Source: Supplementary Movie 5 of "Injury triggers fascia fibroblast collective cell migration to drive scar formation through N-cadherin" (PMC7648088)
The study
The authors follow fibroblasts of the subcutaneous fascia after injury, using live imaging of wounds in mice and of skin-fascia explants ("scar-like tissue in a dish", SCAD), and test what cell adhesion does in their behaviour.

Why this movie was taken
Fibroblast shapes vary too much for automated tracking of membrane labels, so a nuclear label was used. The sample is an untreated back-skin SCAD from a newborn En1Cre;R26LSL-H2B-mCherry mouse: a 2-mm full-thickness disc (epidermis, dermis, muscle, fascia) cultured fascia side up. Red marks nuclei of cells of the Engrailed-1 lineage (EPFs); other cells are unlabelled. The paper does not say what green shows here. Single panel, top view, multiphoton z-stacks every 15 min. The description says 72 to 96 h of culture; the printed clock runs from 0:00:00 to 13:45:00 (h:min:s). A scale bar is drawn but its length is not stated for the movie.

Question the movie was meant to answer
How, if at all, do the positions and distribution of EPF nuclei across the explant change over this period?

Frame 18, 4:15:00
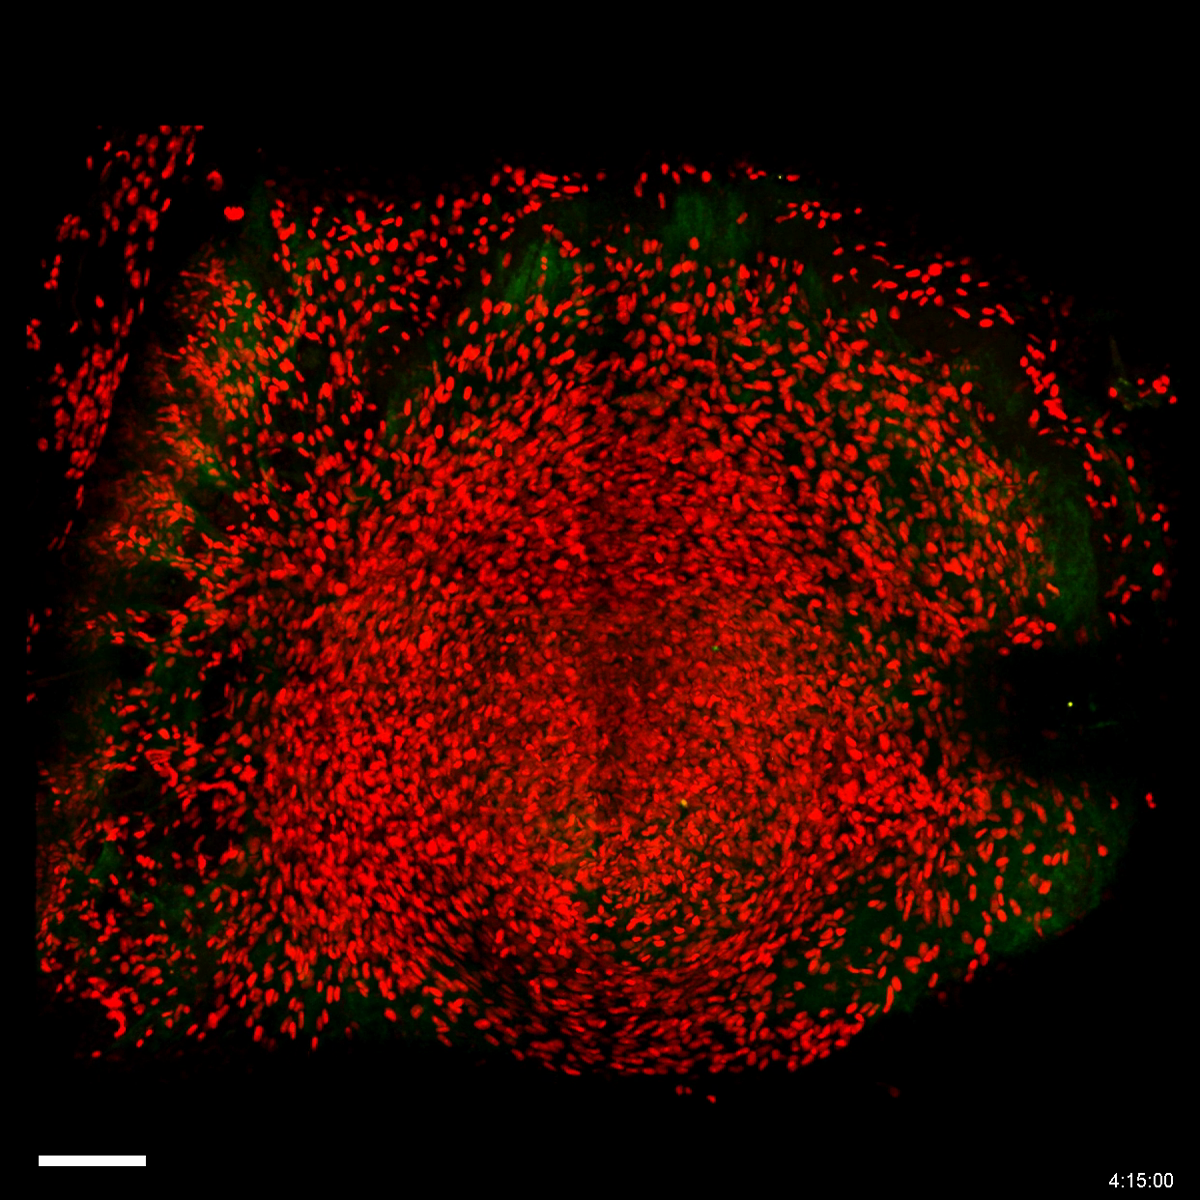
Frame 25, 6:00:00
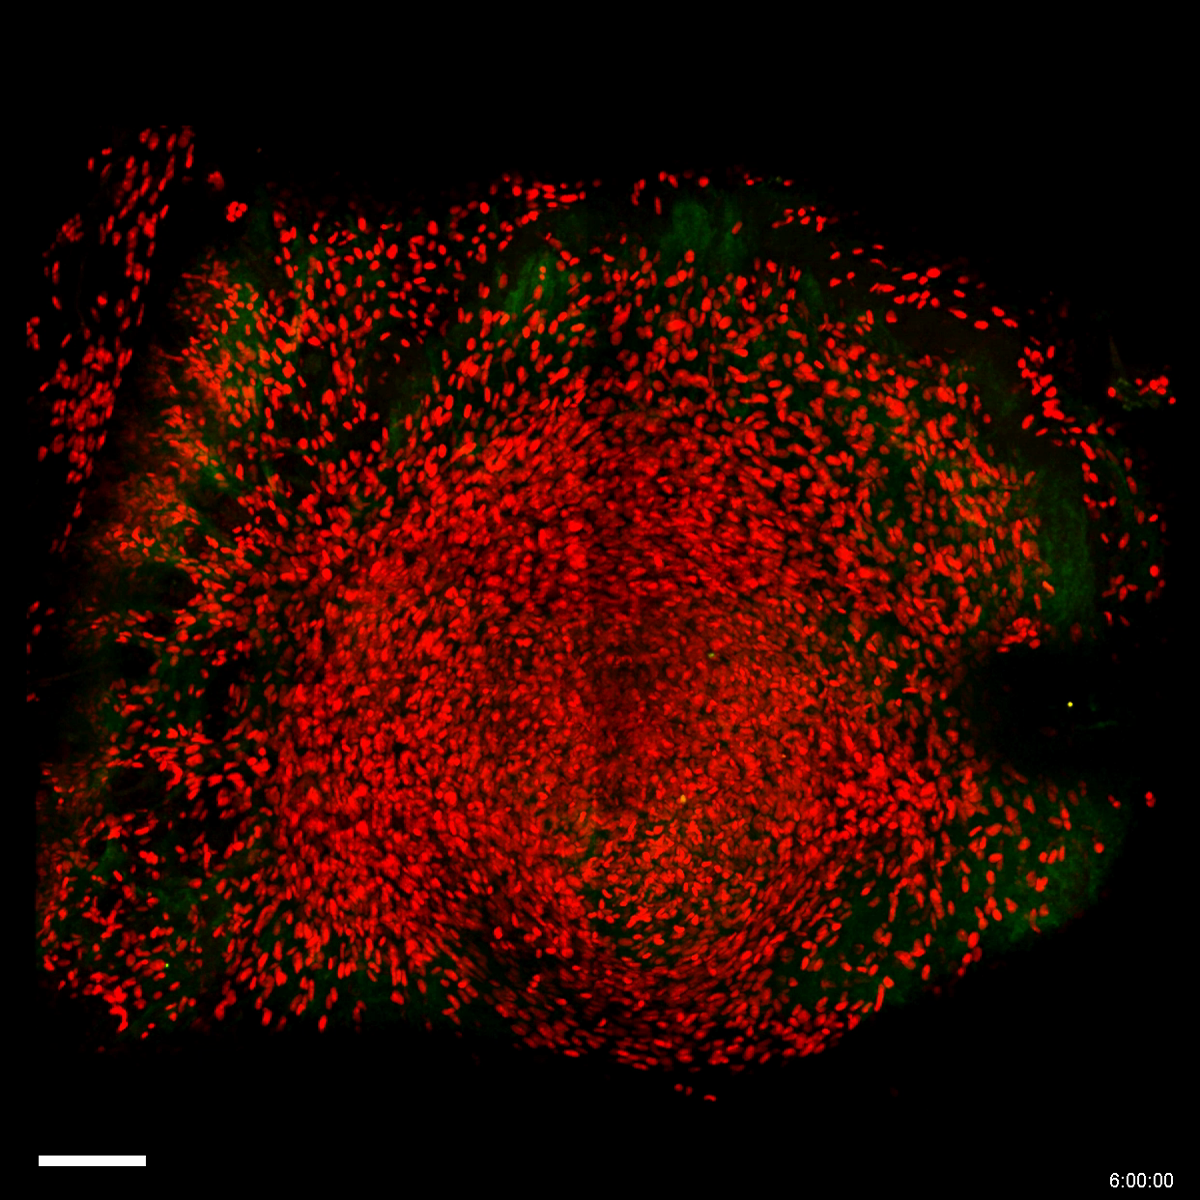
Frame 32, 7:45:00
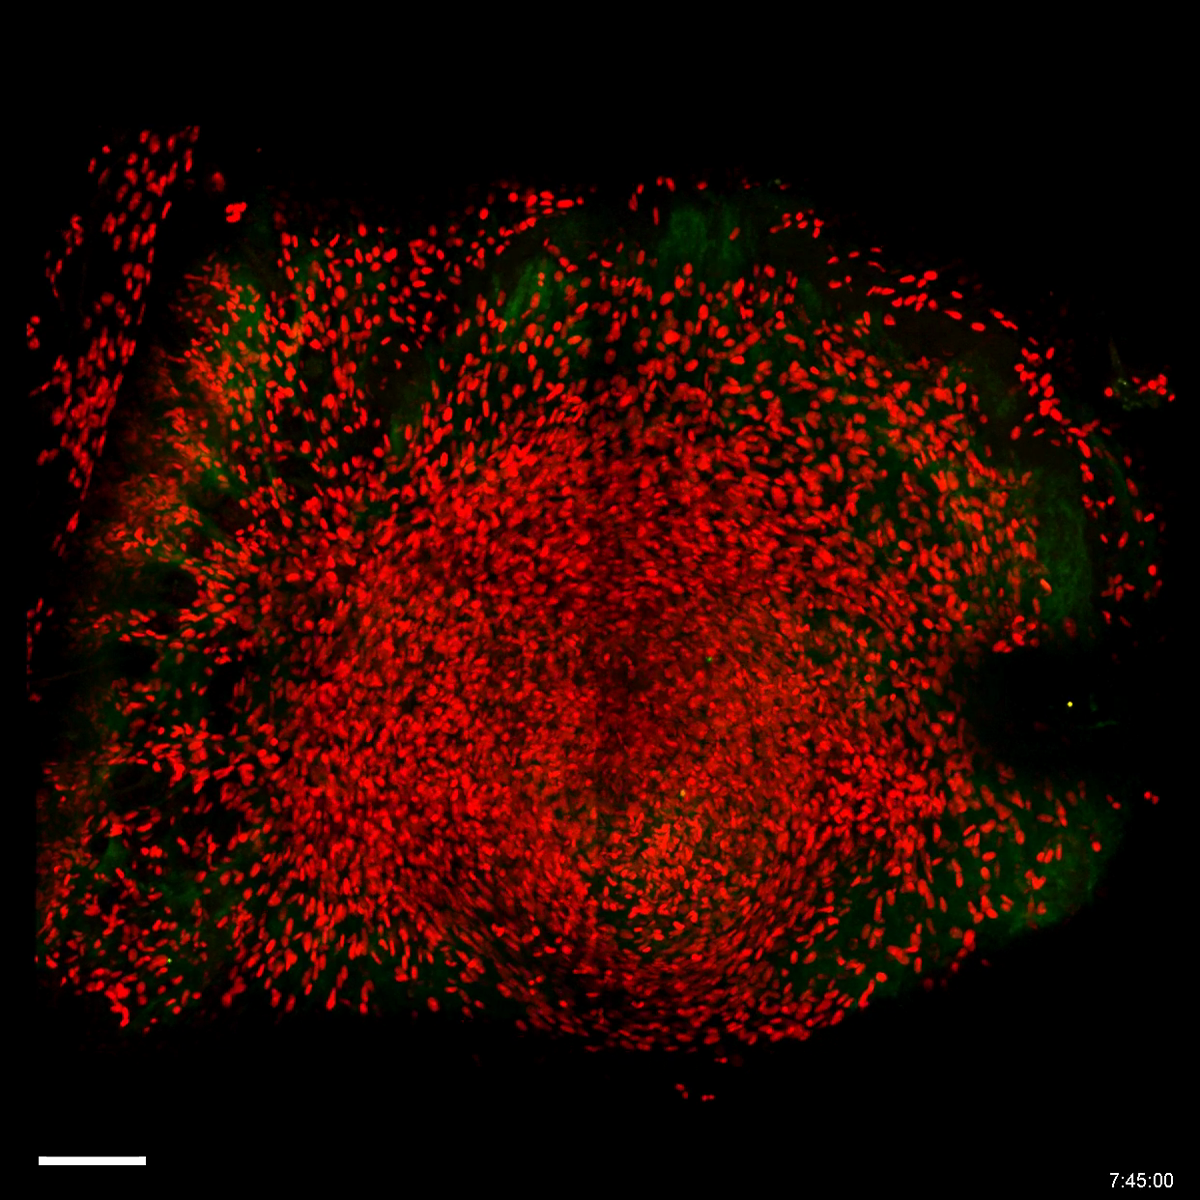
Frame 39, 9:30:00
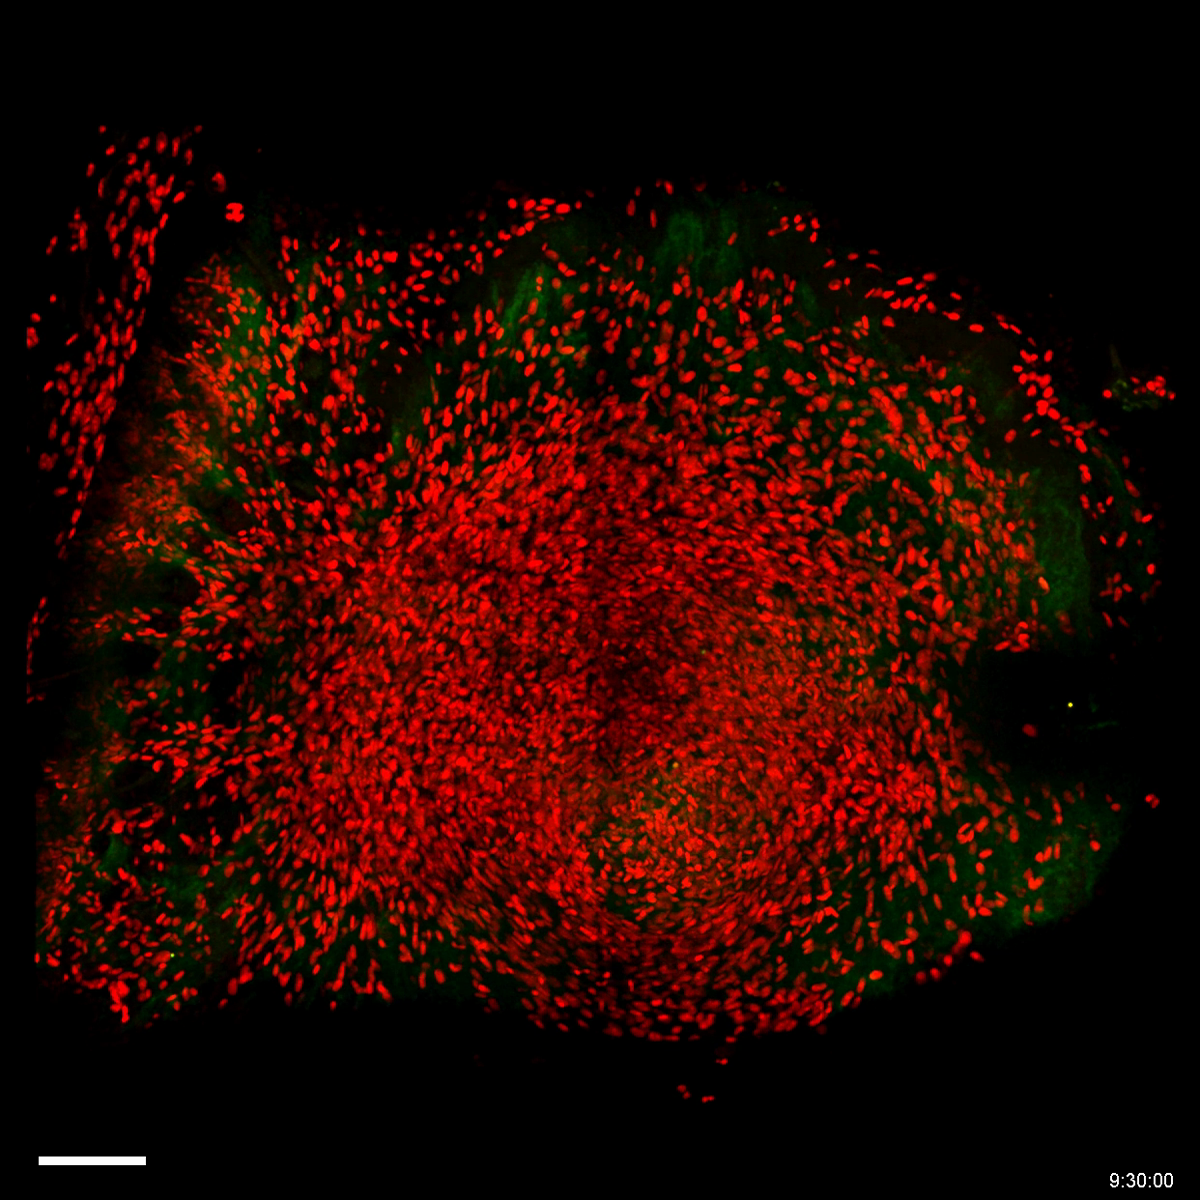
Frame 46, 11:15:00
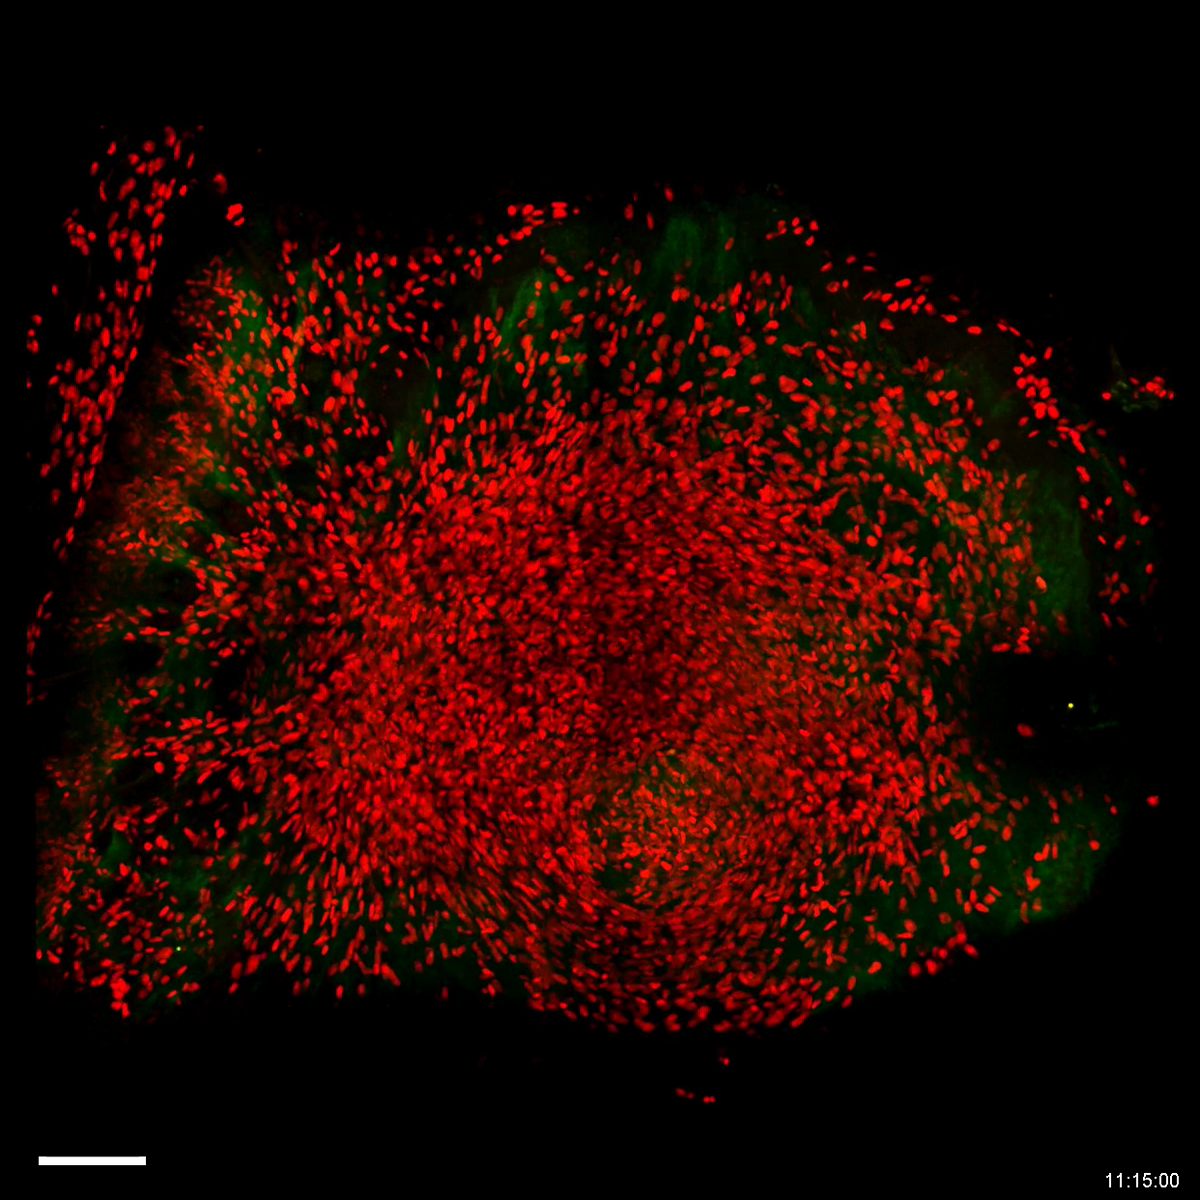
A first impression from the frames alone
EPF nuclei stand perpendicular to a retracting concave margin, while the neighbouring lobe edge has nuclei lying along it. Seen: the lower-left margin becomes an inward arc between two slower regions, and its nuclei fan out pointing into the mass, almost at right angles to the edge. On the bottom lobe many nuclei run along the border. Established knowledge: in contracting tissues held between anchors, cells at a free concave edge usually align along it, because tension there is tangential. Inference: this margin is probably not a simple free edge. It may be held from below or outside by dermis, muscle or unlabelled matrix, or its cells may be actively crawling inward. Two edges of one explant would then have different mechanical boundary conditions.

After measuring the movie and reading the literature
Nuclei point inward at one tissue edge
In one contracting piece of mouse skin, fibroblast nuclei at a retreating margin point into the tissue while those on the neighbouring lobe lie along its edge; half of this pattern was there from the start, and the cause is not settled.

The explant is a contracting disc of newborn mouse skin whose En1-lineage fascia fibroblasts gather towards the middle. The claim is that nuclei at the lower-left margin point into the tissue while those on the adjoining bottom lobe lie along the edge, and that the two edges are therefore held differently.

What could not be tested comes first: no force, collagen or 3D angle measurement is available, and there is no second untreated nuclear explant. The mechanical part remains inference from one margin of one explant.

The contrast itself is real. Measuring each elongated nucleus against the local edge, the margin is clearly perpendicular in 6 of 11 sampled frames, all from frame 25 on, and the lobe is parallel in 11 of 11. Interior nuclei show no bias, and the sign survives changes of mask, smoothing and elongation cut-off.

Its history differs from the reader's account. When the edge was still nearly straight, nuclei on the left half already stood across it, while those on the right half lay along it like the lobe. Only the right half turned, and it ended neutral on average. A concave arc cannot have created an orientation that came before it.

Unequal retraction explains part of this. The margin retreated faster than the lobe, above all early. Carrying the first-frame nuclei passively with the measured flow reproduces two thirds to three quarters of the right half's turn. But this is the only region of three that distinguishes the models. On the left the passive model is no better than assuming no deformation, and it over-rotates the cells. Something may hold those cells at their angle, such as fibres beneath or their own activity. Alignment with velocity is weak at the margin and opposite on the lobe.

The edges do differ in what is visible beneath: green material reaches the margin between the nuclei and is nearly absent under the lobe, and the 3D movie of the same explant shows margin cells on a fibrous rim. Yet green does not predict perpendicular nuclei elsewhere; only 1 of 18 perimeter sectors is strongly perpendicular.

The Exherin-treated explant has 0 of 18 clearly perpendicular sectors, but one treated explant cannot show a need for N-cadherin.

The paper plots inward tracks, not margin angles. Radial boundary alignment of contractile, N-cadherin-bearing fibroblasts is known from patterned monolayers. What is left is a modest tissue example with an unsettled cause.

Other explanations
1. Active crawling or reorientation inward (about 20%). For: lower-left alignment to velocity rises from -0.19 (frame 1) to +0.21 and +0.17 (frames 37, 49); passive model over-rotates the left cells. Against: weak; lobe nuclei lie across their own inward motion (-0.39 to -0.56 from frame 13).
2. Guidance by fibres beneath (about 15%). For: left window at frames 36-56, green axis 118-126°, nuclei 111-120°, coherence 0.31-0.55; this could hold left cells at their angle. Against: right window incoherent (0.08-0.20) and 26° versus 61° at frame 56. Green is not identified; nuclear bleed-through and compression may add texture.
3. Radial boundary alignment needing contractility and N-cadherin (about 10%). For: 0 of 18 perpendicular sectors in Exherin; whole-edge S in the control falls from 0.21 to 0.02-0.06, in Exherin from 0.31 to 0.21. Against: control and Exherin start alike, the control lobe stays parallel, one explant each.
4. Segmentation, edge definition or compression artefact (under 5%): interior S about 0 and stable to settings.
5. Projection: the explant is a dome (Fig. 2f), so the outline may be a falling flank, and at frame 1 the margin lies at the front of the imaged box. Not excluded as a contributor; the frame-1 edge is the least certain.

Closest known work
PMC8478414 (nearest; opened by passages): N-cadherin-expressing rat embryonic fibroblasts on circular patterns change from circumferential (24 h) to radial boundary alignment (48 h) without directed migration; EGTA or reduced contractility abolishes it; 3T3 cells stay circumferential. Same: contractile fibroblasts standing radially at a boundary. Left as new: both orientations side by side on neighbouring edges of one retracting tissue explant.
PMC7648088 (source, opened): same movie and inward convergence; no edge-angle analysis.
PMC8079399 (not opened) and PMC7374753 (not opened): leads only, on fixed boundaries and perpendicular protrusions.

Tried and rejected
Green exposure as a general predictor: rejected, greenest sector (az 20°, 21.8) has S 0.01; only az 120° is strongly negative (-0.39). Concavity as the cause of perpendicular nuclei: left cells were perpendicular before it formed. Passive stretch across the edge: eyy is negative in the lower-left in all 3 periods. Passive flow as explanation of the left cells: no better than no deformation. Disc-centred ring as full cause of lobe alignment: clear at right and bottom, weak at left and top. Searches: checks.

